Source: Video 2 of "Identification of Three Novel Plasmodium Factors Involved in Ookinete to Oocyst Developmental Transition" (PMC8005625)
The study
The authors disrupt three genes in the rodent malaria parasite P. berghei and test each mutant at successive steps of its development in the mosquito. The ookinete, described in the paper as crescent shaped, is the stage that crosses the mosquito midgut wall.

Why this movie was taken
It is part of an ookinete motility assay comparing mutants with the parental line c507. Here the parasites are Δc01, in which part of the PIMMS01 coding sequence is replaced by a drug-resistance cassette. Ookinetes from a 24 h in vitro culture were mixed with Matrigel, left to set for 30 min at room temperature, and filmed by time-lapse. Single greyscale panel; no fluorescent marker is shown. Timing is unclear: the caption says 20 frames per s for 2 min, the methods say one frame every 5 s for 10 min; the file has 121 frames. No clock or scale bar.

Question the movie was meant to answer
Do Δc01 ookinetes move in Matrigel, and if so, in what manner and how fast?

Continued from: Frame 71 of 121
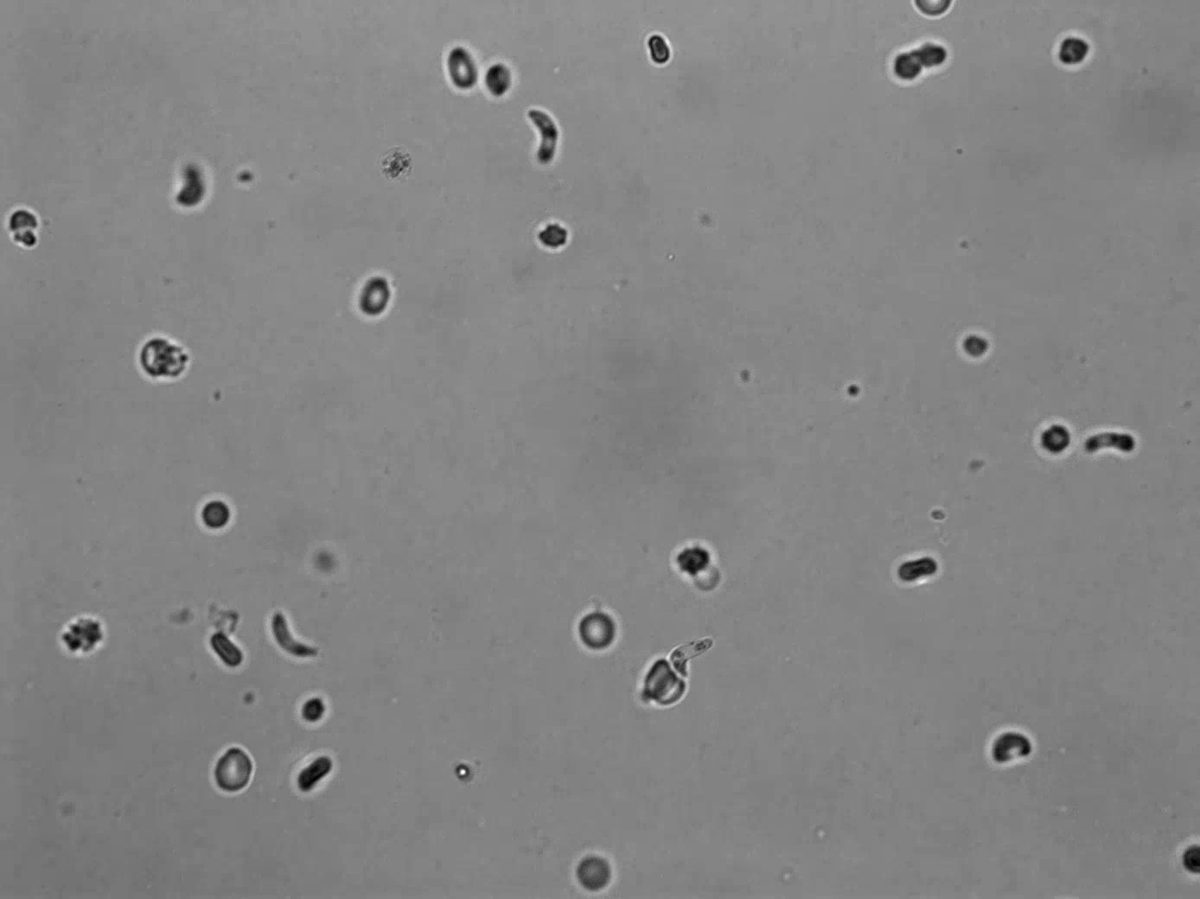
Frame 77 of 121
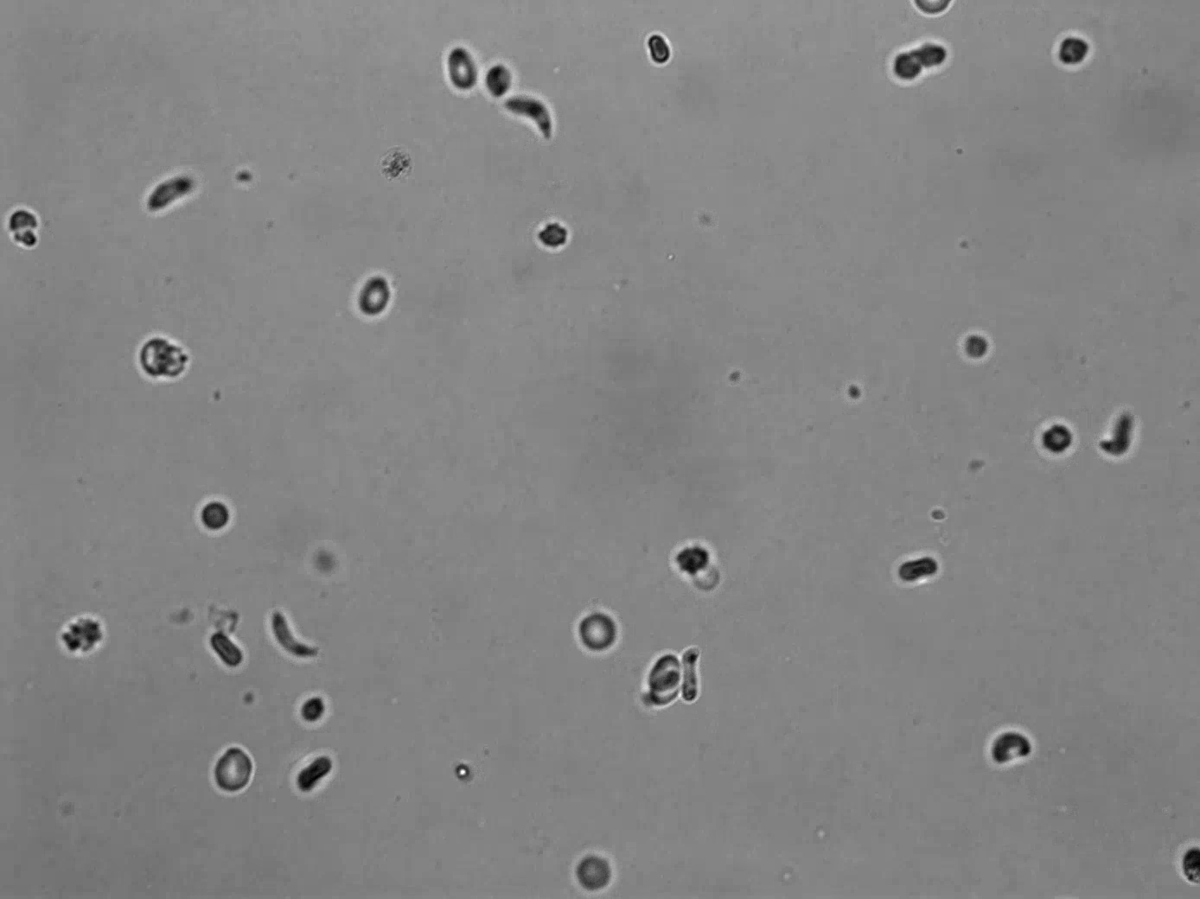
The folded Δc01 ookinete slides past the red cell rather than entering it: its front follows the cell margin, its rear draws in, and its crescent becomes a rod lying alongside. The red cell turns from notched and angular to a narrower oval with little shift of its centre, so contact and sideways compression now look likelier than overlap, though the cell could also have rotated.

The elongated parasite threads around a bend that stays nearly fixed in space: its front turns toward a stationary red cell and its rear follows, gaining almost half a body length, roughly 9–10 µm/min on the earlier assumptions. This favours tracking a curved path, with flexing, over rolling alone.

The once-blurred one repeats a familiar sequence, its dark, rounded front opening sideways into an arm about a right angle off, with its rear following. The short one levels from comma to rod and advances, supporting its earlier tilt. The slender crescent remains paused.

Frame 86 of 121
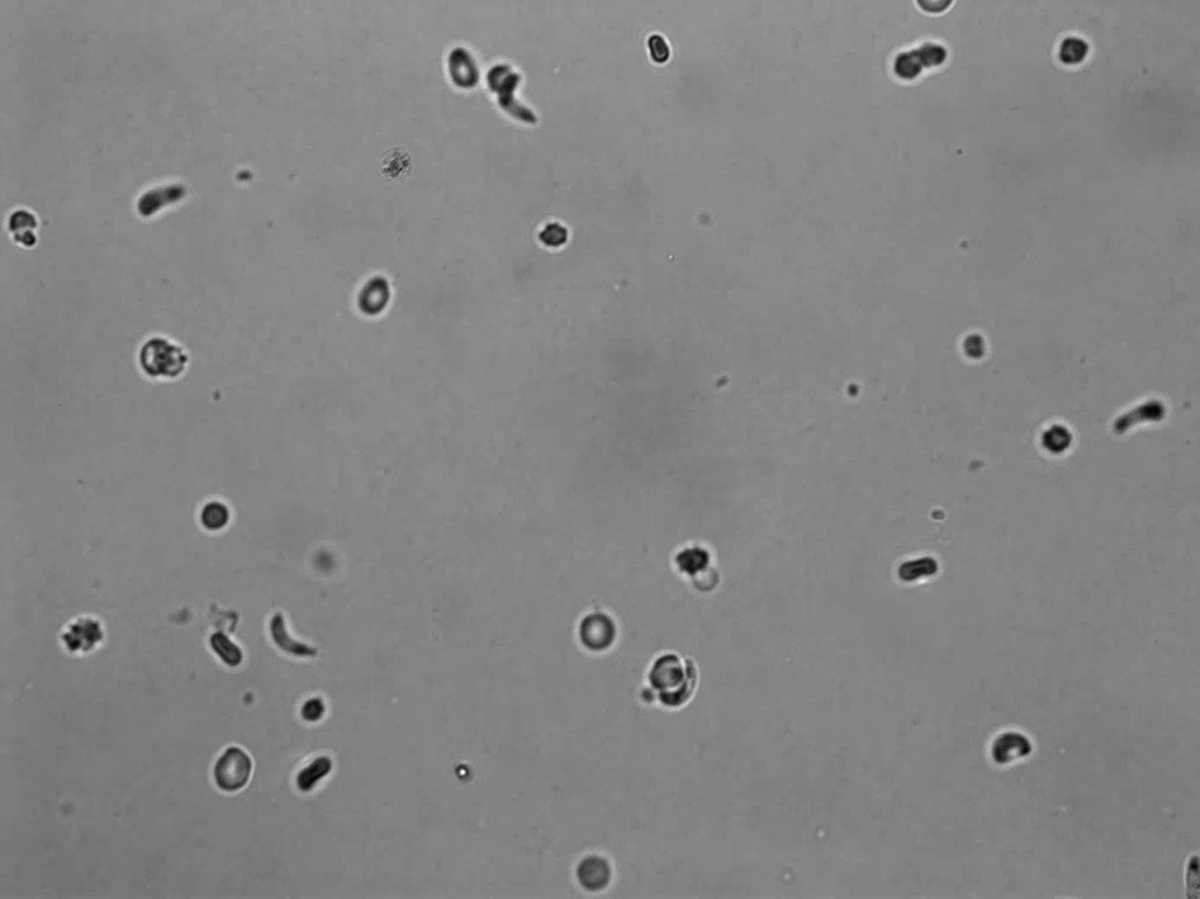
The folded Δc01 ookinete keeps sliding around the red cell rather than entering it: its straight body becomes an arc hugging the cell margin, while the cell widens from a narrow oval back to nearly round and barely shifts. An elastic red cell relieved of sideways pressure would recover this way, supporting contact, although rotation of the cell or partial overlap could mimic it.

The elongated parasite now reaches its own red cell. It first straightens from a crescent, then its narrowed front bends over or against the cell, which holds its place. Its rear gains about a third of a body length, roughly 5 µm/min on the earlier assumptions, slower than before.

The once-blurred parasite opens from a hook through a rod into a crescent, then nearly straightens on a new heading. It gains almost half a body length, so rolling or flexing again accompanies thrust. The short one arches and straightens while creeping forward, broad end first; the slender crescent gains no ground.

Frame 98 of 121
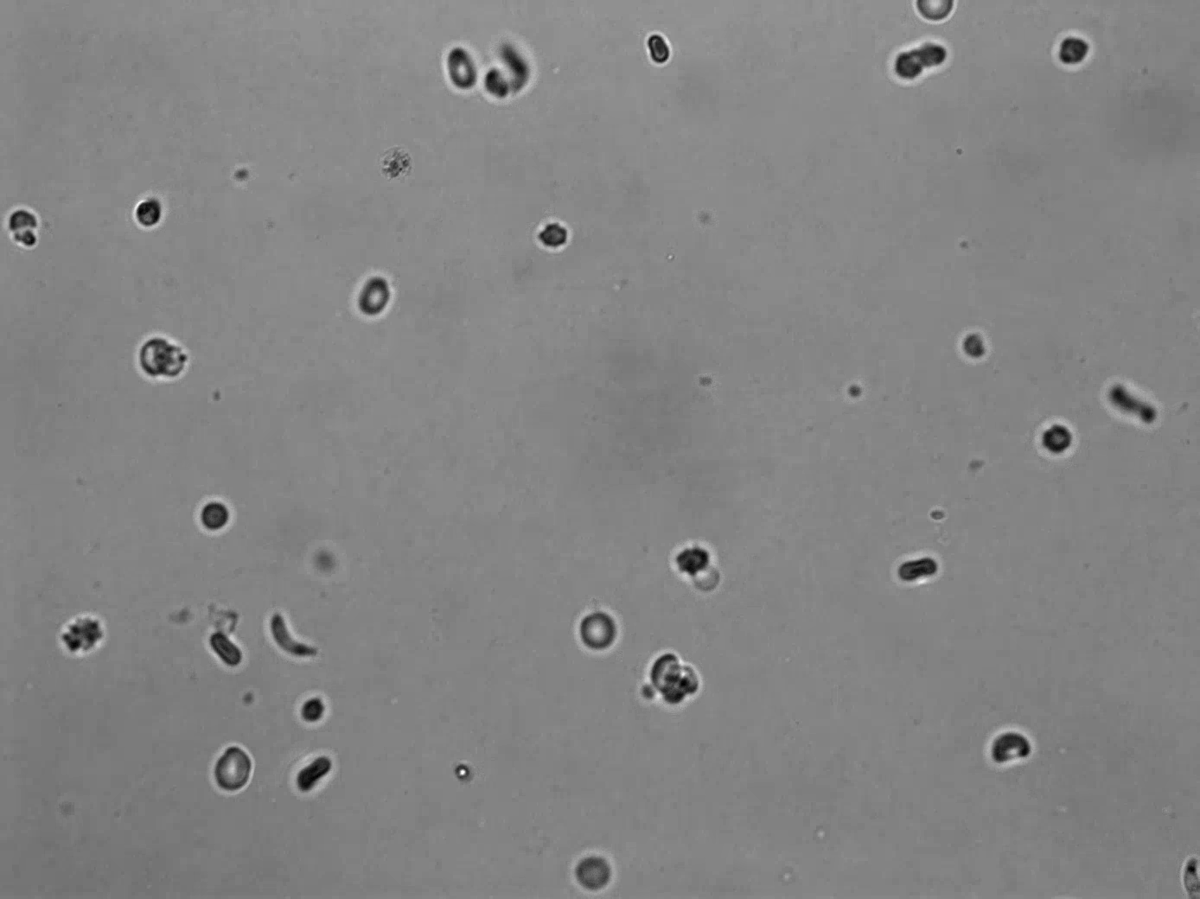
The Δc01 ookinetes are steering steeply in three dimensions, and one swings its heading by about 120°. The once-blurred parasite's front rounds up, then folds back over its own tail into a tight hairpin. Its rear follows round until the body is a rod on the new heading, with little net displacement. Such a bend is sharper than the resting curve, so rolling of a rigid crescent alone seems insufficient; the cell probably flexes too, although tilt could exaggerate the fold.

The elongated parasite crosses its red cell: its tail draws in on one side as a blurred arm emerges on the other, while that cell stays put. Its blur suggests a change of depth and favours passage over or under. It gains about half a body length, roughly 5–6 µm/min on the earlier assumptions.

The short parasite shrinks steadily to a dark disc, so it is probably upending along the optical axis. The folded one bunches into compact lobes over its red cell, which looks narrower again, through renewed compression or overlap. The slender crescent stays still.

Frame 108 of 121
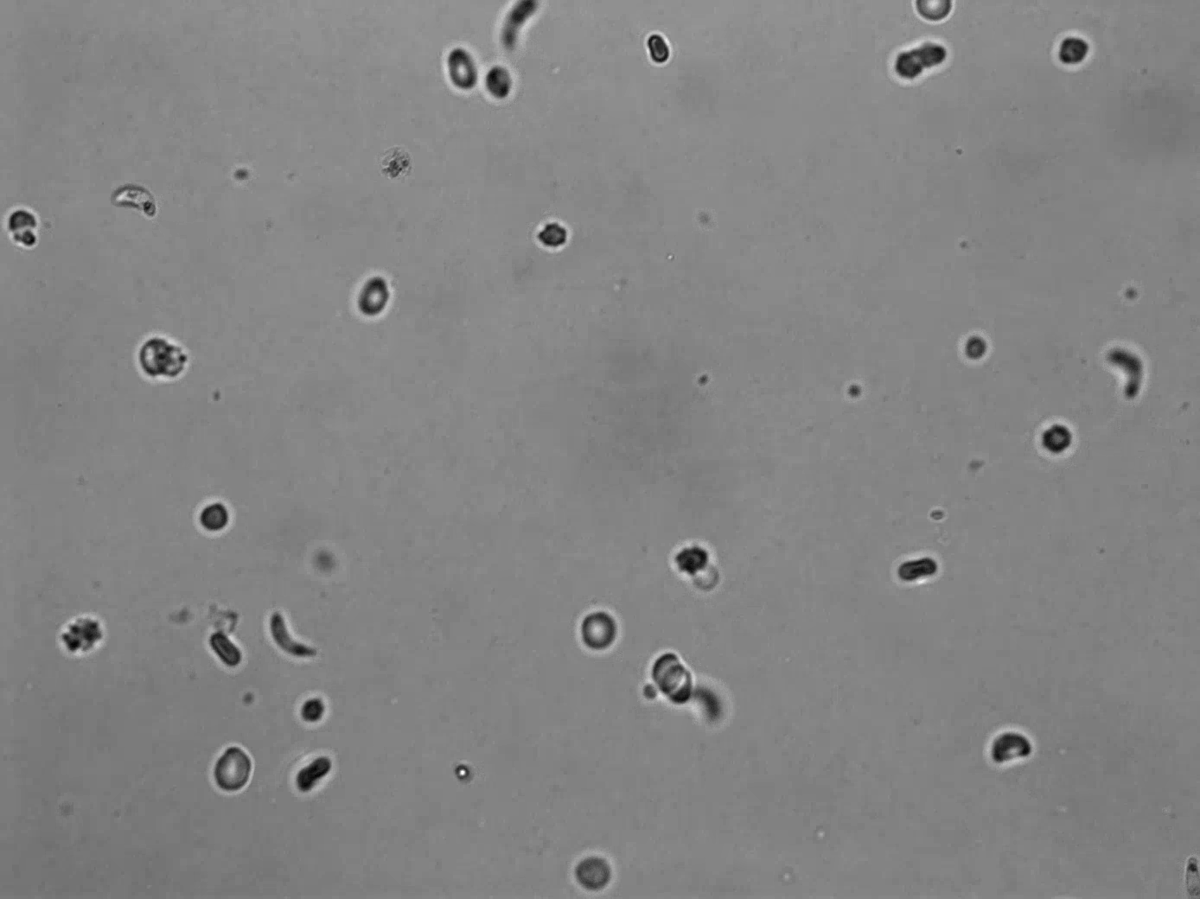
The Δc01 ookinetes are leaving obstacles at different depths, so their motor carries them vertically as well as sideways. The short parasite stays a dark disc at first, then a tapered arm swings out and it ends as a sharp, pale crescent with one dark end where the disc had been. This supports its upended position: it was probably gliding along the optical axis and then levelled out. The dark end may be pigment or a part still tilted.

The folded parasite slips out beyond its red cell as a blurred crescent. That blur favours passage over or under the cell, perhaps with contact. The uncovered part of the cell shows the oval outline and crease it had before the parasite arrived, and its free edge lies within about a tenth of its width of where it started. The earlier narrowing was therefore temporary, from compression, rotation or overlap, and there is no sign of lasting damage.

The elongated parasite clears its red cell, which is nudged by no more than about a tenth of its width, its rear gaining about two-thirds of a body length, roughly 8–9 µm/min on the earlier assumptions. The once-blurred one reverses its bend through a rod, consistent with rolling as it advances. The slender crescent stays still.

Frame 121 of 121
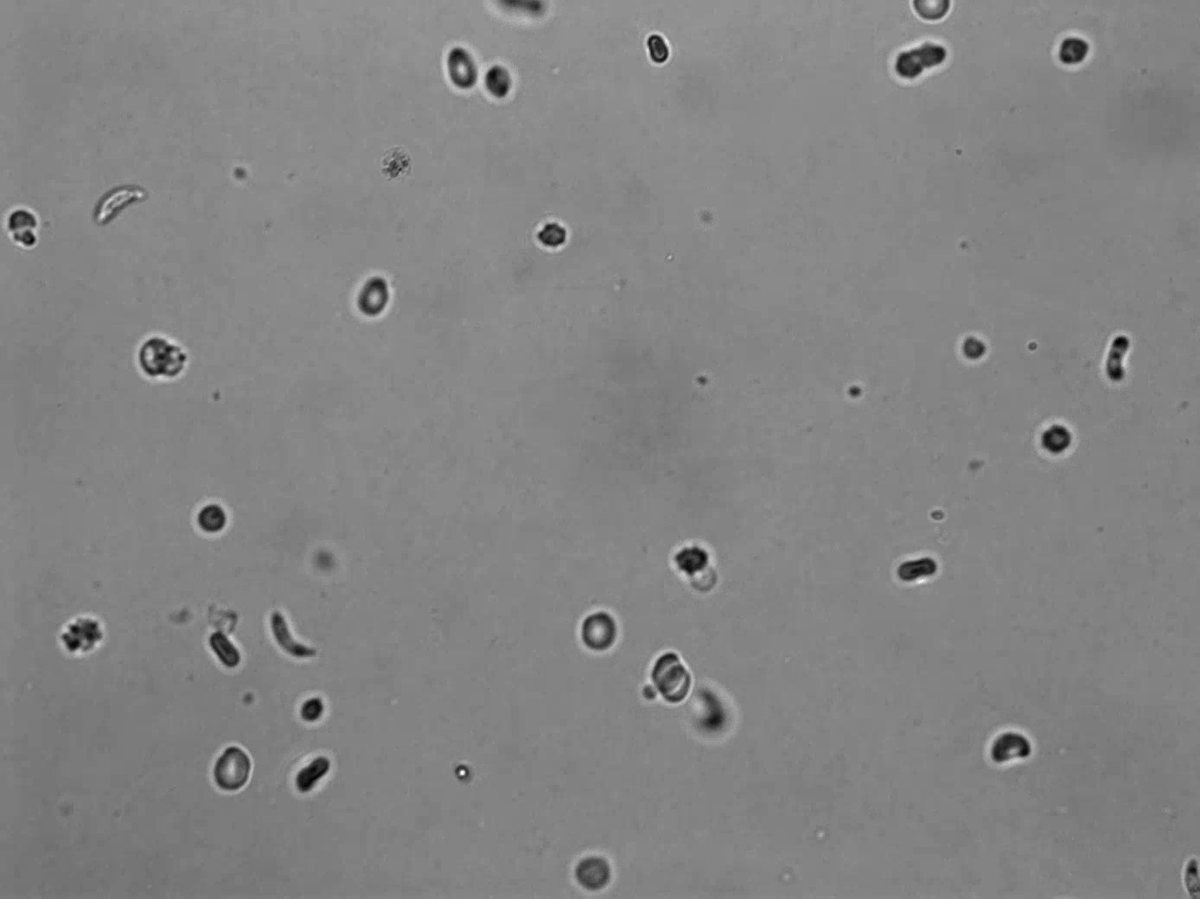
The short Δc01 ookinete finishes levelling out and then glides across the focal plane. Its dark end quickly becomes pale like the rest, so that end was probably still tilted and not a patch of pigment. The full, sharp crescent then swings to a steeper heading and advances up to half a body length, roughly 5 µm/min on the earlier assumptions.

The once-blurred parasite climbs or descends into focus while turning: a hook opens into a rod with a dark, rounded front, curls into a tight C, then straightens upright with little net advance. This repeats its earlier tilt-and-roll turns, probably with some flexing. The folded parasite stays blurred and gains little. The red cell it left keeps its crease, so the crease belongs to that cell, not to an overlying parasite. The elongated parasite bends as it leaves the field; the slender crescent stays paused.

Overall, Δc01 ookinetes glide in turning, corkscrew-like but intermittent paths, so partial PIMMS01 disruption spares the motor. Whether speed is normal needs comparison with c507.

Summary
Six cells in the field fit *P. berghei* ookinetes. In other work, gliding is driven by an actomyosin motor beneath the plasma membrane, which sweeps secreted adhesins rearward; none of these molecules is visible here. At 5 s per frame, the movie lasts 10 min. Five Δc01 parasites clearly glide from frame 7 (0.5 min), while most red cells hold position. Their curved bodies repeatedly roll, tilt and change focus (frames 12–44, 1–3.5 min), as expected of corkscrew-like travel. Some pass over, under or beside blood cells (frames 24–50 and 71–108) and tug or turn some of them, and one swings its heading by about 120° (frames 86–98, 7–8 min). By frame 121, the parasite that passed the upper crenated cell is leaving the field, while the once-blurred one has ended only about one body length from its start despite a winding path of roughly five. The sixth, a slender crescent, is displaced once and returns to where it began (frames 29–40), so it is not shown to glide.

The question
Yes, Δc01 ookinetes move in Matrigel; the movie shows this clearly (frames 7, 29, 50, 71 and 121). Their manner is intermittent, turning gliding. Rolling is probable (frames 18–24, 36–44), with some flexing, but one focal plane cannot prove a full helix. Averaged along their tracks, four parasites travel at about 4–8 µm/min, with short bursts to about 15; net displacement is often slower. This assumes 10–12 µm bodies and 5 s intervals, which the 121 frames and 10-min method support; movement in depth is missed. Published wild-type averages in Matrigel are 5.8–10.5 µm/min (PMC4286792, PMC3402405). In the study's c507 movie, six ookinetes followed the same way, each for part of the film, cover about 0.03–0.05 body lengths per frame against 0.03–0.055 here. The ranges overlap, so no large loss of speed is evident. Few cells, an apparently different magnification and sliding red cells in the c507 field leave a modest difference open. In these cells, the partial disruption spares motility.

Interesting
1. The slender crescent shifts by about two-fifths of a body length, turns nearly 40°, and returns to its starting place (frames 29–40). Its brief jumps, near 24 µm/min, outpace the usual gliding of its neighbours. It may be tethered, with the gel recoiling, or passively disturbed. Confidence is high for the return, low for the cause. Faster imaging with beads in the gel and an actin inhibitor could separate these.

2. The folded parasite's crenated neighbour is slowly drawn by about a third of its width during contact (frames 12–51), then moves back by about half its width as the parasite leaves (frames 51–57), ending slightly beyond its first position. Most of this fits elastic recoil. Another crenated cell switches from a spiky star to a ring within one frame as the once-blurred parasite pulls away (frames 35–36), probably by turning. Gliding therefore seems to load its neighbours mechanically; confidence is moderate to high. Traction microscopy could test this. The other red cell's crease was already present in frame 1, so it is not lasting damage from contact; its temporary narrowing could still be compression, rotation or overlap.

3. The once-blurred parasite folds into a hairpin sharper than its resting curve (frames 86–98). The cell may flex despite its microtubule skeleton, perhaps helping it navigate tissue; other work notes that migrating ookinetes undergo considerable constrictions (PMC3402405). Confidence is moderate, because tilt exaggerates bends. Fast three-dimensional imaging of labelled membrane and microtubules, in Δc01 and c507, would measure bending and roll handedness.

